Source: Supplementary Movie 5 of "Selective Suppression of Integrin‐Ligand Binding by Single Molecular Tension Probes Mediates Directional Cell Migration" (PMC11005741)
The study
The authors plate mouse embryonic fibroblasts on fibronectin-coated glass carrying molecular tension probes. Each probe presents an RGDfK peptide that binds integrin αvβ3 and ruptures above a set force: 12 or 56 pN (double-stranded DNA probes) or 198 pN (PEG probe held by biotin-neutravidin). They ask how this force limit affects adhesion, signalling and migration.

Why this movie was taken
To follow focal adhesion kinase (FAK) phosphorylation in living cells. Cells carry a cytosolic FAK FRET biosensor (ECFP and YPet) that responds to phosphorylation at Tyr397. Colour shows the biosensor signal, not protein amount: dark/purple is low FAK phosphorylation ("Non-phospho FAK"), orange to yellow is high ("Phospho FAK"); background is white. Three panels, one cell each: 12 pN (left), 56 pN (middle), 198 pN (right). The printed clock runs from 0 to 170 min in the usable frames; the legend instead says every 30 min for 6 h. Scale bars 50 µm.

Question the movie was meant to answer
Does the FAK biosensor signal change over time, where in the cell, and does it differ between the three probes?

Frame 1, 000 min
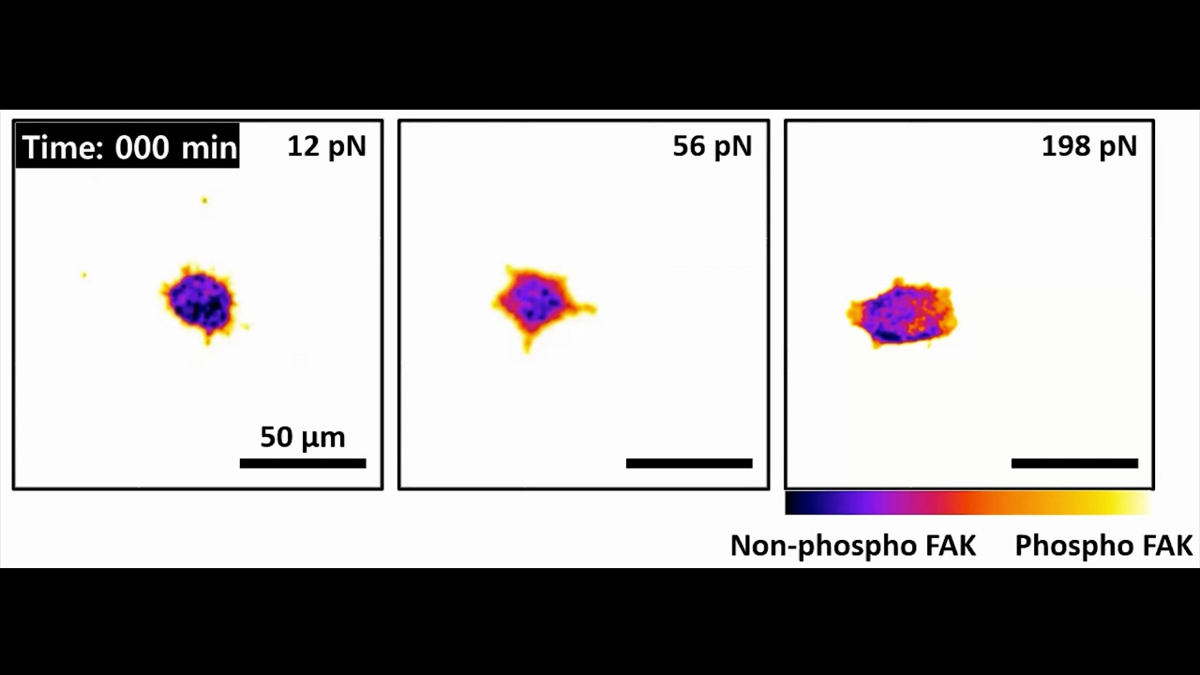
Each fibroblast grips its substrate through integrins, which bind ligand outside the cell and couple through talin and vinculin to contractile actin inside. FAK gathers at these adhesions. In other work, clustering and tension help open it so that it autophosphorylates at Tyr397, creating a docking site for Src and promoting adhesion turnover and protrusion. Here the probes cap the force an αvβ3-RGD bond can bear: above 12, 56 or 198 pN the probe ruptures and that anchor is lost. With other RGD probes, cells needed bonds that resist about 40 pN to spread (PMC9719539), which separates the 12 pN surface from the other two. The fibronectin coat offers other integrin ligands, so adhesion need not depend on the probes alone.

At clock zero all three cells are small and little spread, but they already differ. The 12 pN cell is compact, roughly 26 µm across with short spikes, and its biosensor reports low FAK phosphorylation through most of the body. The 56 pN cell extends a few tapered processes and reads somewhat higher. The 198 pN cell is the longest, about 44 µm, and its FAK signal is highest at its two ends, extending inward from one of them, perhaps where adhesions are loading, though a cytosolic sensor diffuses and cannot mark single adhesions. The high rim, about 2 µm wide on every cell, should not be read as signalling: the background is drawn at the high end of the scale, and weak edge signal distorts FRET ratios (PMC8418531). With one cell per probe, these starting differences could also reflect cell-to-cell variation or spreading stage.

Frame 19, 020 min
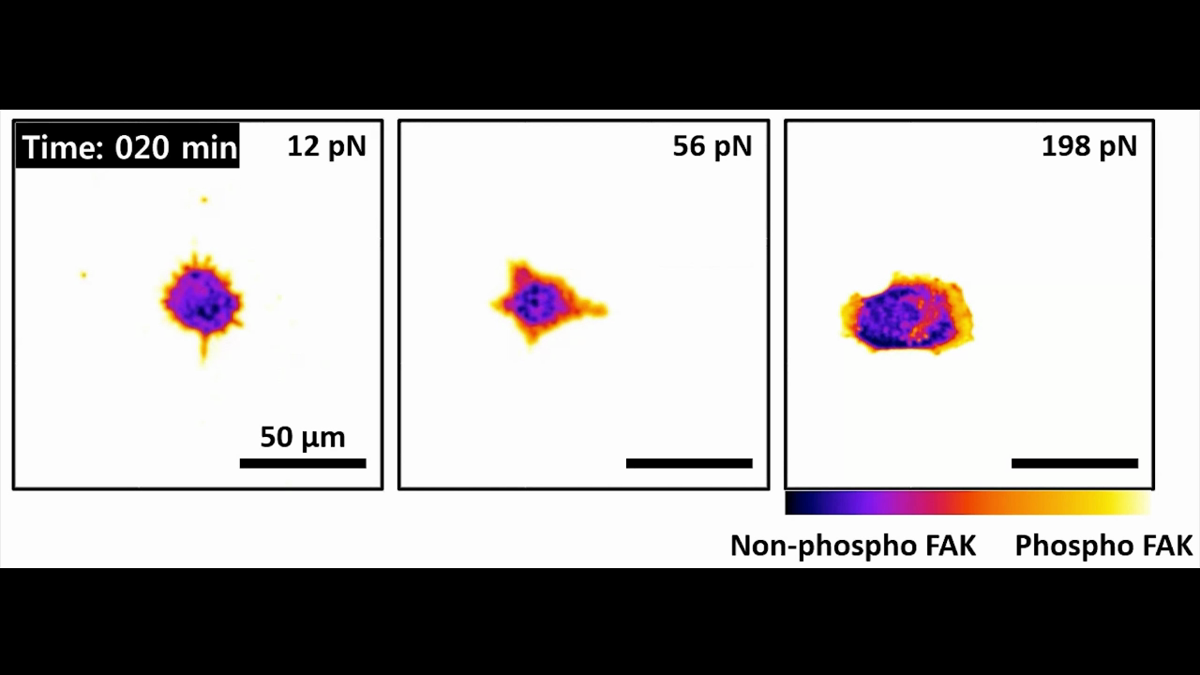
The 198 pN cell is spreading, and its high FAK phosphorylation sits in the new margin. It pushes out a broad sheet at both ends and along one long side, lengthening from about 44 to 54 µm, while signal falls through much of the body and persists in a patch behind the wider sheet. Probably Rac- and Arp2/3-driven actin extends these margins, and new integrin adhesions activate FAK beneath them. The opposite long side stays smooth and barely advances, perhaps held by a contractile actin cable. At several micrometres wide, this zone is harder to dismiss as an edge artefact than the thin rims, though thin cytoplasm could still bias the ratio.

The 56 pN cell probes without spreading much: one process shortens as another lengthens, then this reverses, while its rounded low centre, probably the thick region around the nucleus, hardly changes in signal or place. The 12 pN cell grows longer spikes but no broad sheet; its body signal rises slightly and remains low, so weak FAK signalling there is not entirely static.

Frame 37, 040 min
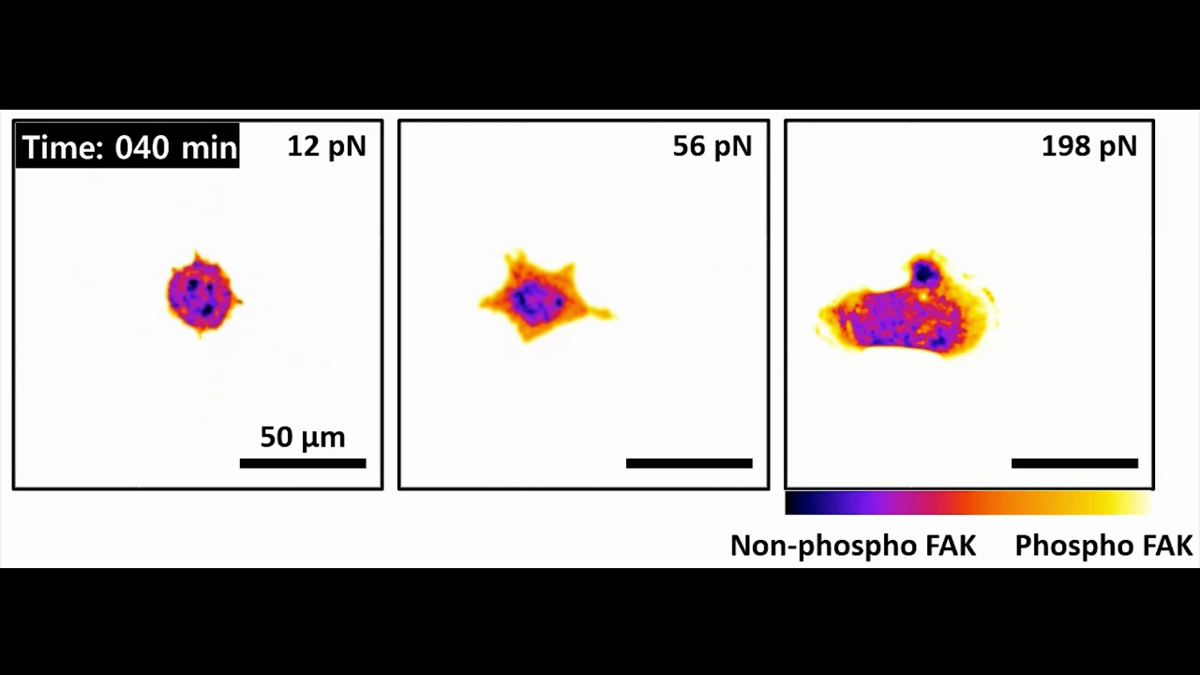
The 198 pN cell keeps turning protrusion into lasting spread, lengthening from about 54 to 68 µm. High FAK phosphorylation stays in the advancing sheets, while broken arcs at their edges suggest ruffling. Signal also rises in the body, reversing its earlier fall. The smooth long side now bows inward between the ends, supporting the idea of contractile actin pulling between anchored sites. By 40 min a round, low-signal lobe, roughly 12 µm across, sits on the opposite side; it could be a bulge of thicker cytoplasm or another small cell or fragment, and one frame cannot decide.

The 56 pN cell becomes star-shaped, with concave edges between its tips and a broader zone of high FAK signal, consistent with tension on a few separate adhesions. In the 12 pN cell, body FAK signal climbs by 30 min, while the long spikes are still out, and stays near that level, apart from small low spots, at 40 min, after the spikes are lost and the body rounds up to about 27 µm, probably because those anchors failed. FAK signal here does not simply track spreading. All three cells rise between 20 and 30 min, however, so a shared change in imaging cannot be excluded.

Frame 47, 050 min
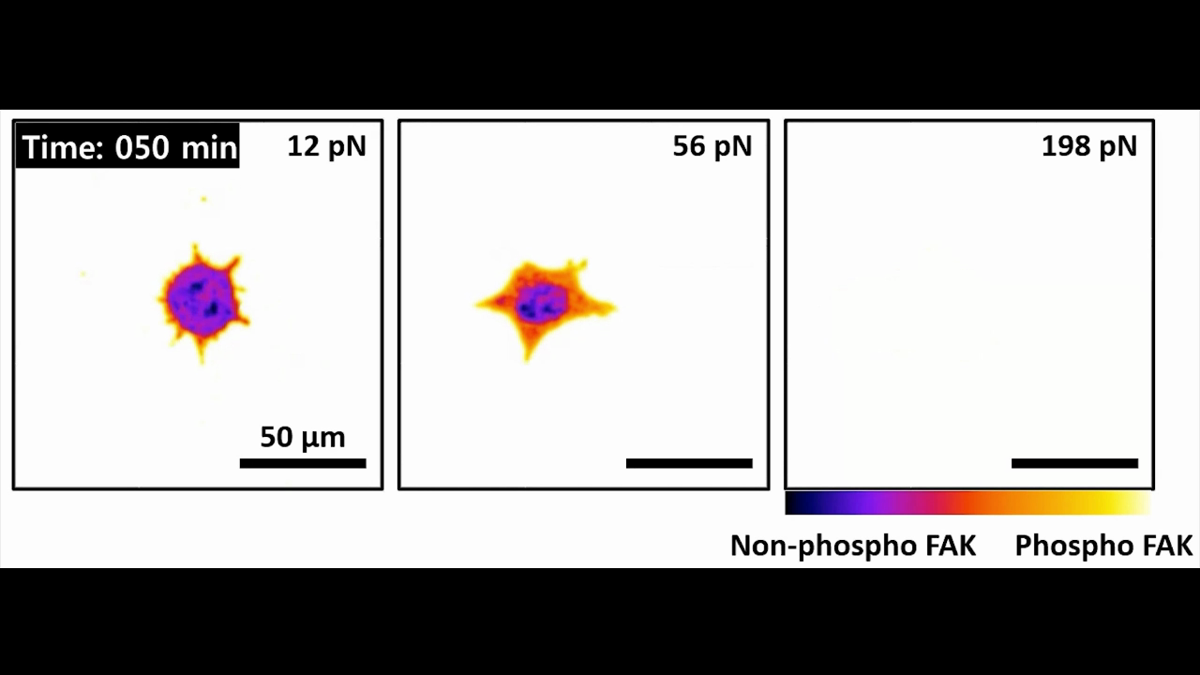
The 12 pN cell is probing again without gaining a broad hold: it sends out short spikes around its whole margin, some nearly 10 µm long, while its body stays round and widens from about 27 to 31 µm, little more than before it rounded up. Actin bundles probably push these spikes out, but their anchors seem too weak or short-lived to support a sheet. FAK phosphorylation in the body falls only part of the way back and stays above its starting level, so part of the earlier rise was passing and part persists.

The 56 pN cell keeps its star shape but redistributes its grip. One tip withdraws, another lengthens by about 7 µm, and the thin side process broadens at its base. High FAK signal fills most of the cytoplasm between the tips, leaving a low centre, probably the thick region around the nucleus.

The 198 pN panel is blank. A well-spread cell is unlikely to detach without trace in 10 min, so this is probably a missing image, and says nothing about its adhesion.

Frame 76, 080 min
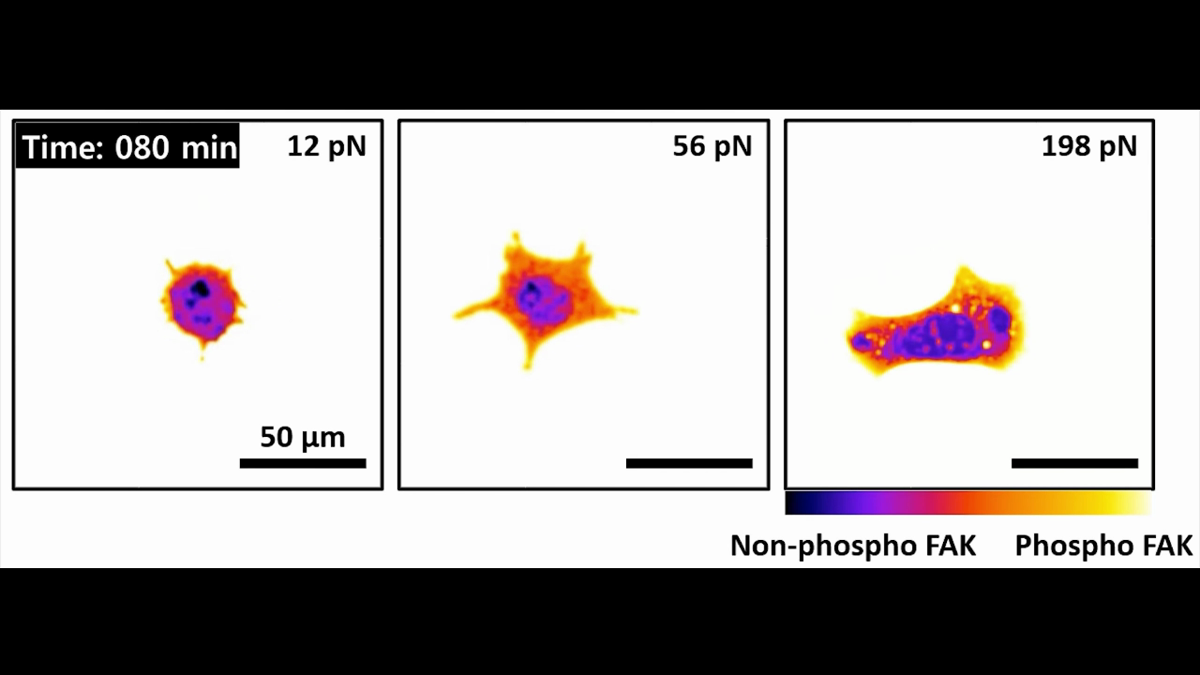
The 56 pN cell is now converting probing into spread. It first pulls back one tip, then regrows it by 70 min while two tips on the opposite margin establish themselves and thin processes lengthen on both sides. Its widest span grows from about 55 to 73 µm, close to the 198 pN cell's length, but with slender arms rather than sheets. High FAK phosphorylation fills the enlarged cytoplasm at a nearly unchanged level, around a low centre that also holds steady, so the active area grows rather than the activity within it. Concave edges suggest that contractile actin pulls between tips that now hold.

The 12 pN cell stays round. Its spikes shorten overall, and its body FAK signal rises until 70 min, then partly falls: its signalling fluctuates without yielding spread.

The 198 pN cell, absent through 70 min, reappears still about 70 µm long, which supports missing images rather than detachment. All of its edges are displaced by roughly 10 µm or more toward its broad end; with no fixed landmark across the gap, this could be crawling or a reframed field. The lobe on its concave side has gone and a rounded low patch now lies inside the broad end, perhaps the same material. Both long sides bow inward between high-FAK ends, while the thick centre reads low. Small pale spots may be vesicles that exclude the cytosolic sensor, making the ratio unreliable there.

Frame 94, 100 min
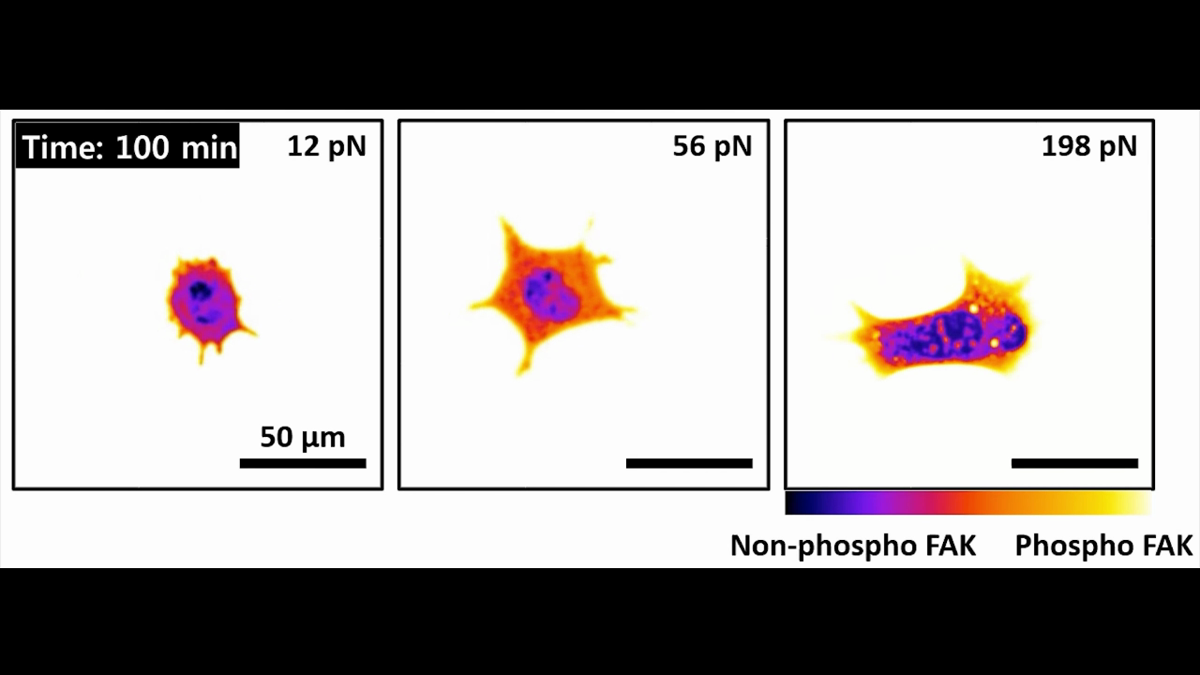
The 198 pN cell has stopped gaining length and is reworking its grip. Its ends first draw in slightly, from about 70 to 67 µm, then its broad, rounded margins sharpen into several points by 100 min, probably where adhesions hold while the edge between them is pulled back. High FAK phosphorylation persists at these ends, but the low-signal interior deepens and expands. A rounded low region near one end swells from about 9 to 14 µm by 90 min, nearly reaching the margin; it could be thick cytoplasm or an organelle rather than local dephosphorylation.

The 56 pN cell exchanges arms for broader spread. One thin side process breaks into beads, then shortens, while an upper tip gains about 6 µm and the lower tip a few. Its FAK signal stays high around a low centre, so losing one anchor does not collapse signalling.

The 12 pN cell's body signal rises and falls again. One lengthening spike draws out its base, but the cell remains compact.

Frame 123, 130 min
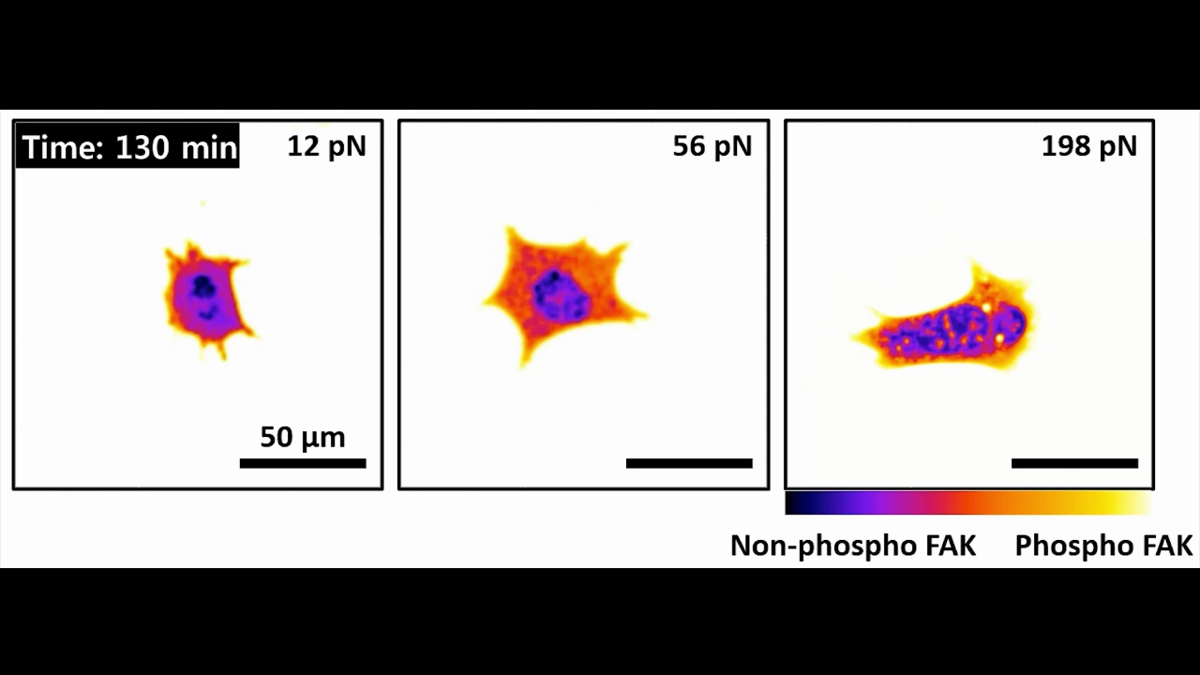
The 56 pN cell turns a failed thin arm into a broader hold. By 110 min the slender process is gone, and the margin beside it fills out, then sharpens into a new corner by 130 min. Other tips draw in a few micrometres as the low-signal centre shifts about 4 µm toward the advancing side, perhaps the start of polarised movement; one anchored tip keeps its place to within about 1-2 µm along the direction of this shift, so stage drift is unlikely to explain it. Its FAK signal eases slightly but stays high.

The 12 pN cell loses its long spike by 120 min, leaving a speck where the spike had reached, probably a membrane remnant. New corners then form, and one side bows inward between them, suggesting that these anchors bear tension. Body FAK signal rises at 120 min and falls again, so grip and body-wide signalling remain uncoupled.

The 198 pN cell throws out thin points at both ends by 120 min and pulls most of them back by 130 min, while drawing in two corners by 3-4 µm and flattening the edge between them. High FAK persists at both ends. Its low interior deepens at 110 min, then partly recovers; a higher-signal band now separates the rounded lobe, favouring a distinct compartment.

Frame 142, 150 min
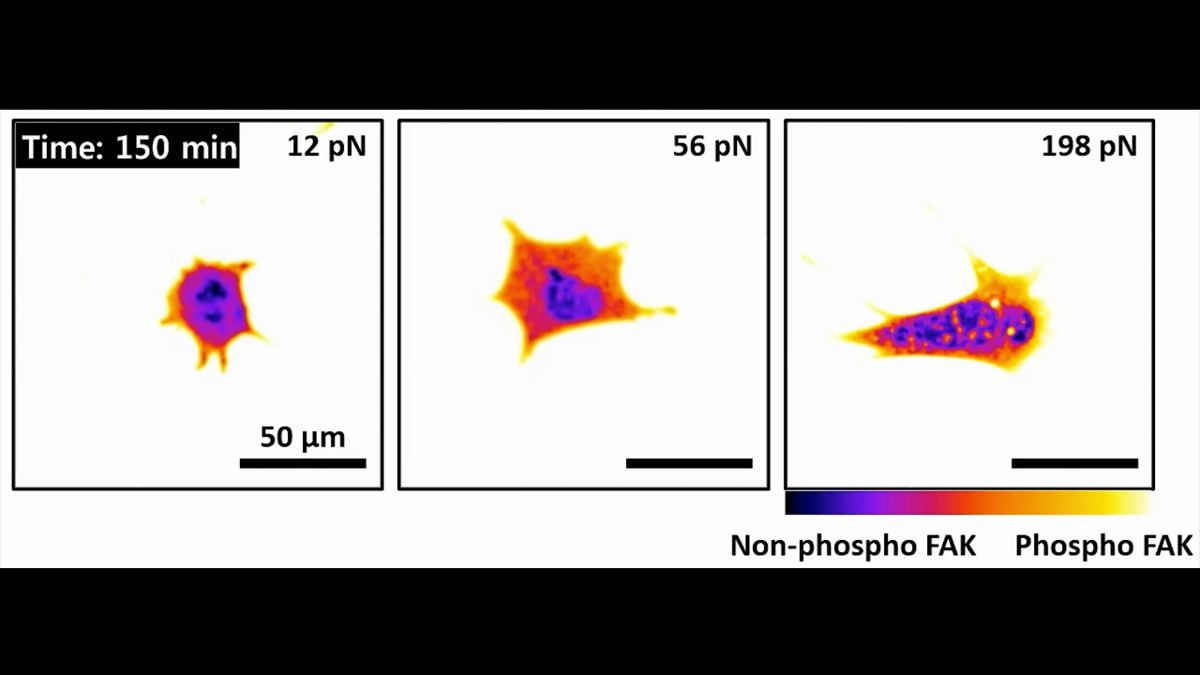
The 198 pN cell resumes lengthening and takes on a polarised shape: it goes from about 72 to 81 µm, mostly by 140 min, with one end tapering to a point while the broad end puts its horns and corners back out. High FAK phosphorylation marks the broad end and the taper's tip, around a persistently low interior. The rounded lobe inside the broad end is unstable: it shrinks to about half its area and fades at 140 min, as the margin beyond it advances, then darkens and enlarges again by 150 min. A reversal this fast fits cytoplasm thinning and thickening better than a stable second cell. Contractile actin is probably narrowing the taper while protrusion continues opposite, though which end would lead is unclear. Faint strands beyond the cell could be thin fibres or remnants, or belong to neighbours.

The 56 pN cell extends one side tip into a slender arm about 10 µm longer, while the opposite tip draws in by roughly 4 µm. Its low centre shifts again toward the extending arm, strengthening the case for polarised movement; its cytoplasmic FAK signal stays high.

The 12 pN cell trades spikes on one margin for longer ones on the opposite margin without spreading, and its FAK signal stays low. The two anchors flanking the taut side persist.

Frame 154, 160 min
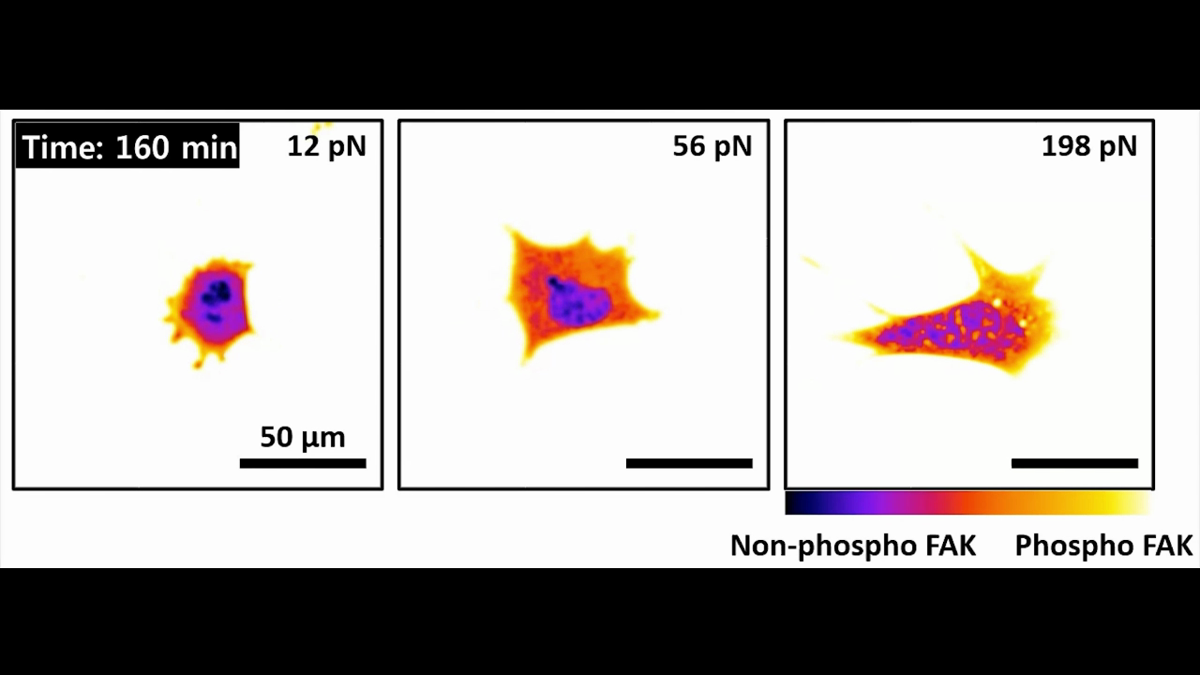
The 198 pN cell is consolidating its broad end into a high-FAK-phosphorylation sheet. Within 10 min the rounded low-signal lobe there disappears, and the margin beyond it advances about 2 µm while one horn strengthens. A pale spot, probably a vacuole that excludes the sensor, moves about 6 µm into the space the lobe had occupied, so cytoplasm may be flowing forward. Because such spots read at the opposite extreme from the lobe, the lobe was more likely thick cytoplasm that flattened than a vacuole that emptied. FAK signal also rises through the body: the low-signal area falls from about 480 to 155 µm². Activation may be recovering more widely, but thinning could itself raise the apparent signal. The taper stays anchored opposite, making the broad end the better candidate for a front.

The 56 pN cell loses about 7 µm of its newly extended arm but keeps a broad-based corner. Its opposite margin draws in and its low centre moves roughly 3 µm toward that corner, consistent with slow polarised movement under sustained cytoplasmic FAK signalling.

The 12 pN cell swaps the spikes on one margin for short side spikes. Its taut side persists as a corner's thin extension vanishes, and its high-signal rim widens slightly, without spread.

